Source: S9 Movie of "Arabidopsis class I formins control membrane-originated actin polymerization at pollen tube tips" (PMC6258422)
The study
The authors use T-DNA insertion mutants of two pollen-expressed formins (proteins that can nucleate actin filaments), AtFH3 and AtFH5, and live imaging to test what they do in the actin cytoskeleton and growth of Arabidopsis thaliana pollen tubes.

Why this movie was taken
It is one of four matching movies (wild type, fh3-1, fh5-2 and the fh3-1 fh5-2 double mutant). This one shows a single living pollen tube of the fh5-2 mutant, a knockout allele of AtFH5, growing in vitro. Actin filaments are labelled with Lifeact-eGFP, driven by the pollen promoter Lat52; the image is greyscale, with brighter meaning more labelled actin. There is one panel. The methods describe time-lapse Z-series with 0.7 µm steps; whether each frame is a projection is not stated for the movie file. Frames are 2 s apart, with a printed clock from 0 to 358 s. No scale bar is visible in the supplied frames.

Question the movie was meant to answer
In a growing pollen tube lacking AtFH5, how are actin filaments arranged, especially near the tip, and how do they change over time?

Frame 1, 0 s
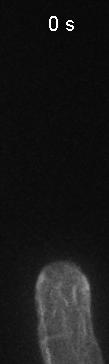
A pollen tube is a single cell that elongates only at its tip, where secretory vesicles fuse to add membrane and wall material while turgor pushes the dome forward. Actin organises that delivery: in pollen tubes generally, long cables in the shank carry myosin-driven organelles, while short-lived filaments polymerise from the apical membrane and form a dense subapical array that helps gather vesicles at the tip. Class I formins span a membrane and can nucleate and elongate filaments from profilin-bound actin, so they are good candidates for building the apical population. This tube lacks AtFH5, so the movie tests what AtFH3 and other nucleators can still organise without it.

At the start, the cell has a smooth, rounded dome and still assembles filaments close to its tip. Lifeact-eGFP is strongest along the cortex at the shoulders, on both flanks, whereas the extreme apex holds a weaker, mostly diffuse signal, perhaps including unbound probe or unresolved fine filaments. Behind the dome, thin, wavy filaments run through the interior, mostly lengthwise, with one strand crossing the shank obliquely. AtFH5 is therefore not essential for all tip-proximal actin here, but one frame cannot show growth or turnover, or whether this array is abnormal without wild type.

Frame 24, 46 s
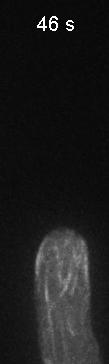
The mutant tube is growing, and its actin array is being rebuilt as it goes. The apex advances steadily by a little over half a tube width in 46 s, so vesicle delivery and wall expansion continue without AtFH5. The cortical actin at the shoulders keeps pace with the moving dome instead of being left behind on the flanks, which implies continual assembly near the new tip, probably by AtFH3 or other nucleators, matched by loss or rearrangement further back.

Apical actin is less constant: Lifeact-eGFP brightens along part of the apical rim at 16 s and forms a small off-centre patch at 30 s that has gone by 38 s, consistent with brief, local polymerisation. Behind the dome, several lengthwise filaments now slant together toward the tube's centre. In the shank, the oblique strand is gone by 8 s, and a conspicuous cable on one side is later followed by one on the other; turnover or movement through the imaged depth could explain either.

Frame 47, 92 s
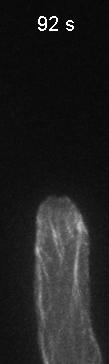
The mutant tube keeps elongating at the same pace, about another half tube width, while its subapical actin shifts from a fine mesh to a collar and then to fewer, more distinct bundles. A short oblique bundle behind the dome is bright at 54 s and gone by 62 s. Fine actin gathers instead in a band across the tube just behind the apex, joining the two shoulders and clearest at 66 to 70 s, so the subapical array is redistributed toward the tip rather than simply lost. From 76 s lengthwise filaments stand out behind this band, and by 92 s they form longer, brighter strands, one running rearward from a shoulder. Filament elongation and bundling out of the collar probably both contribute, though movement through the imaged depth could add to it.

The dome also narrows from about 68 s, leaving a shoulder that stays almost in place as the tip advances. Wall expansion has probably become confined to a smaller apical zone while the flank wall stiffens. The extreme apex remains dim, and cortical actin on the opposite flank now lags behind the tip, so the shoulder array tracks growth less faithfully than I suggested earlier. Whether actin reorganisation drives the narrowing is unclear.

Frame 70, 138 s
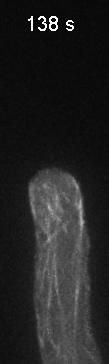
The mutant tube advances another half tube width or so, slightly slower at first, and steers gently toward one flank. The dome has regained nearly full width but is offset from the older shank, so the narrowing I described now looks more like the start of an asymmetric change in growth axis; wall yielding more on one side is a likely cause.

On the flank with the old shoulder, a bright actin focus stays almost still while the tip grows past it. Cortical Lifeact-eGFP then lengthens ahead of it, nearly reaching the dome by 138 s, consistent with fresh assembly on newly deposited membrane.

Behind the dome, one oblique bundle is distinct from 108 s, thickest at 130 s, and by 138 s has given way to short, crossing filaments. Severing or unbundling is plausible, as is movement in depth. A longer oblique strand in the shank disappears between 108 and 122 s. The apex remains dim, so this growth proceeds without a stable, bright apical array.

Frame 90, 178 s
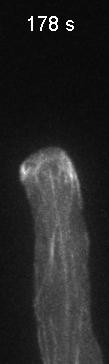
The mutant tube first stretches cortical actin over its dome and then gathers it into two strong shoulder arrays, while growing about another 0.4 tube width at a slightly lower average pace. At 146 to 150 s the cortical strand at the shoulder opposite the bulging flank extends almost to the apex, and a weaker one rises to meet it, so thin signal outlines nearly the whole dome; by 152 s it has retreated. This is probably brief assembly on the apical membrane, so tip-membrane actin can still form here without AtFH5. A tangle behind the dome at 144 s has gone by 152 s, and filaments then collect as a collar just behind the apex, clear by 164 s. By 178 s Lifeact-eGFP is strong at both shoulders at once, which suggests net assembly or bundling there, with AtFH3 a likely contributor. So the dim, sparse tip actin I described earlier was a passing state, not a fixed consequence of losing AtFH5.

One flank flares steadily outward, and from about 166 s a bright actin focus builds in this bulge beside the advancing dome. Vesicle delivery may be shifting there, though actin could equally be responding to local wall yielding.

In the shank, crossing filaments give way to mostly lengthwise bundles, conspicuous at 172 s. The rear part of the opposite flank's cortical strand fades as its front brightens, favouring turnover.

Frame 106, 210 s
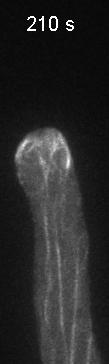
The mutant tube repeatedly assembles and dismantles actin at its tip while growing a little under a third of a tube width, close to its recent pace. The focus in the flared flank fades and splits by 184 s. Lifeact-eGFP then concentrates at the opposite shoulder, close to the apex, at 194 s, while a new cortical strand builds on the flared side. At about 198 s the two nearly meet across the apex, the brightest apical rim so far, before the signal withdraws to the shoulders by 204 s. By 210 s, strands from both shoulders curve inward behind the apex, alongside a central filament bundle. AtFH3 or other nucleators can probably supply such arrays, including transient actin at the apical membrane, though whether their geometry is normal cannot be judged here.

The flare rounds into a broad dome that leans toward that side, yet the opposite shoulder holds the brighter actin for most of this time. Bright actin alone therefore does not mark the direction the tip is heading, weakening my suggestion that the focus signalled redirected delivery.

The opposite cortical strand loses its rear portion, again favouring turnover. In the shank, an oblique bundle at 184 s gives way to long, nearly parallel cables, probably through bundling and realignment, with depth changes possible.

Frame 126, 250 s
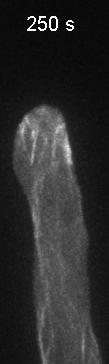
The mutant tube swings its growth axis back from the flared side while taking its tip actin apart and rebuilding it as lengthwise filaments. It grows about 0.4 tube width, slowly until about 224 s and then faster. Until then the tip still heads toward the flare; by 240 to 250 s it points slightly the other way. The dome tapers and the widest part of the flare stays behind, so wall expansion has probably narrowed to a smaller apical zone and shifted within the dome. The opposite shoulder, now on the side of the turn, carried the brighter cortical actin before the swing began, so actin could help to direct it, though one such sequence may be coincidence.

On the flared side, the cortical strand breaks up by 224 s into short oblique pieces, then bright foci at 230 s. A lengthwise bundle stands nearby by 244 s and is longer and thinner at 250 s, consistent with disassembly followed by elongation or bundling. On the opposite flank, cortical actin splits into paired strands, then brightens behind the shoulder, trailing the tip. Tip filaments can thus re-form without AtFH5, while the apex stays comparatively dim and diffuse.

In the shank, the parallel cables fade after 236 s, leaving mainly a strand along the flared side's flank. Disassembly, sideways displacement or depth changes could explain this.

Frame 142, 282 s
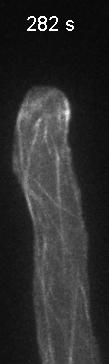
The mutant tube extends its tip actin rearward into long cables while growing about a third of a tube width at a fairly steady pace. Short lengthwise filaments behind the apex lengthen from 256 s. On the side opposite the old flare, one becomes a thin cable reaching well into the shank by 282 s, consistent with elongation or end-to-end bundling, so this tube can still link its subapical and shank actin without AtFH5.

On the flared side, a junction of filaments joins the shoulder to a lengthwise bundle at 266 s and is gone by 272 s. Cortical actin at the opposite shoulder, which trailed the tip at 250 s, catches up and concentrates beside the dome by 282 s, as that shoulder bulges outward and the tip leans a few degrees to that side before straightening. Here bright actin and local expansion coincide, but neither is shown to cause the other.

In the shank, a thick, wavy cable, continuous by 260 s, has largely gone by 272 s; fine strands and a new oblique one follow. Unbundling or movement in depth could explain its loss.

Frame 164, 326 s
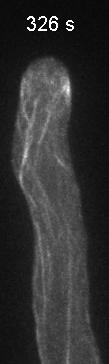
The mutant tube keeps its growth going at a slightly faster pace, adding about half a tube width, while its tip actin reorganises within seconds. At 288 to 290 s, cortical Lifeact-eGFP at the shoulder opposite the old flare sweeps over the dome almost to the apex, probably through brief assembly on the apical membrane. The arc retreats by 296 s, so AtFH5 loss does not prevent transient apical arrays in this tube.

By 304 s, a thick oblique bundle spans the subapex to the flared flank; by 312 s it has been replaced by mainly lengthwise strands there, consistent with realignment or turnover. These strands form a long cable following the bend into the shank, while the opposite side's thin cable breaks into pieces by 304 s and fades, perhaps partly by leaving the imaged depth.

The dome becomes rounder and at first advances nearly straight, then from about 310 s leans a few degrees away from the old flare. Actin is brighter at the shoulder on the side of the turn well before it begins, as well as during it, but this remains only a correlation.

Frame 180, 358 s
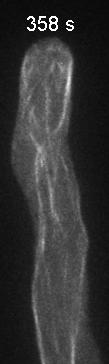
The mutant tube ends the movie still growing, about a third of a tube width in 32 s and slightly more slowly, while it consolidates actin along one flank. At the shoulder opposite the old flare, the focus and its inward-slanting bundle give way to a compact cortical strand by 342 s. This stays almost in place while the tip advances, then lengthens both ways by 358 s, its rear curving into the subapex. Assembly plus bundling is likely. The tip holds a steady lean of several degrees toward this flank, so the brighter actin and the growth direction agree here, without showing which leads.

The cable along the old bend shifts progressively inward between 326 and 342 s, favouring sideways displacement over simple disassembly. Strands converge into a junction behind the subapex by 358 s, leaving the flare with mostly diffuse signal.

The apex remains comparatively dim, with only short filaments beneath it. Without AtFH5, this tube sustains growth and changeable tip arrays; whether those arrays are weaker or misarranged depends on comparison with wild type.

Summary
A pollen tube grows by fusing vesicles at its tip, where turgor expands the soft new wall, and actin organises delivery to that site. This fh5-2 tube grew throughout, adding about 3.7 tube widths in 358 s, at roughly 0.7 tube width per minute for the first 92 s and slowest at 210–224 s.

Its tip actin was repeatedly rebuilt. Cortical actin marked both shoulders at 0 s, a subapical collar formed at 66–70 s, and distinct bundles had formed by 92 s. Cortical actin outlined nearly the whole dome at 146–150 s, a second collar appeared at 164 s, and the shoulder arrays strengthened until they almost met across the apex at 198 s. They broke up by 224–230 s, and lengthwise filaments then re-formed, reaching the shank as a long cable by 282 s. Another arc swept almost to the apex at 290 s and retreated by 296 s. By 358 s one flank carried a long cortical strand.

The growth axis drifted toward one flank until about 224 s, then swung back, leaving bulges on alternate flanks. AtFH3 probably supplies much of this actin: AtFH3 and AtFH5 are redundantly required for actin assembly at the pollen tube membrane (PMC7744591), and in the matching double-mutant movie the tip is almost empty of filaments.

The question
Without AtFH5, this tube has a mostly dim apex, cortical actin concentrated at the shoulders, variable subapical collars and bundles, and largely lengthwise shank cables (0, 66, 92, 210, 282 and 358 s). The tip arrays change within seconds: near-apical arcs come and go at 146–150, about 198 and 288–290 s. Tip actin and growth therefore do not strictly require AtFH5.

The matching movies suggest a partial loss. Relative to each tube's own shank, signal in the subapical zone is about 1.7 times as bright in wild type, 1.3 in fh5-2, 1.05 in fh3-1 and 0.6 in the double mutant, and the apex itself is about 1.0, 0.85, 0.85 and 0.45. A dim extreme apex flanked by bright shoulders also occurs in wild type, so that pattern is not the defect; the wild-type array is denser. These are single tubes, and shank brightness differs between genotypes too, so the ranking is suggestive. Some disappearances may be movement in depth, and single-filament assembly and severing rates were not resolved.

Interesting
1. The wall preserves bulges on alternate flanks (358 s), where the tip flared and then shifted its axis. Wild-type tubes show smaller bumps, and the tube carrying AtFH3-eGFP in fh3-1 has bulges at least as large, so bulging is probably not specific to losing AtFH5. Poorly centred vesicle delivery or uneven wall yielding could cause it. I am confident of the shape but unsure of its cause. Imaging vesicles and pectin in several tubes of each genotype would test this.

2. Some cortical actin stays nearly still while the tip advances (about 92–138 s, and after 330 s), as if anchored to membrane or wall. AtFH3 is a good candidate: it lies all around the pollen tube periphery, its extracellular part hardly moves in leaf epidermal membranes, and it marks membrane threads still attached to the wall after plasmolysis (PMC9232206). Confidence is high for the immobility and low to moderate for the anchor. Imaging tagged AtFH3 together with actin in fh5-2, and an AtFH3 lacking its extracellular part, would test it.

3. The brighter shoulder did not mark where the tip was heading at 180–224 s, when the tip leaned the other way, but the tip then swung toward that shoulder, and it leaned toward the brighter flank again after 310 s. Over the whole movie, turning toward a flank follows brighter actin there by about 24 s, but the relation is not clearly above chance in this one tube and was not found in the wild-type or fh3-1 tube. Confidence is low. Many tubes, and local actin disruption, could establish order and cause.

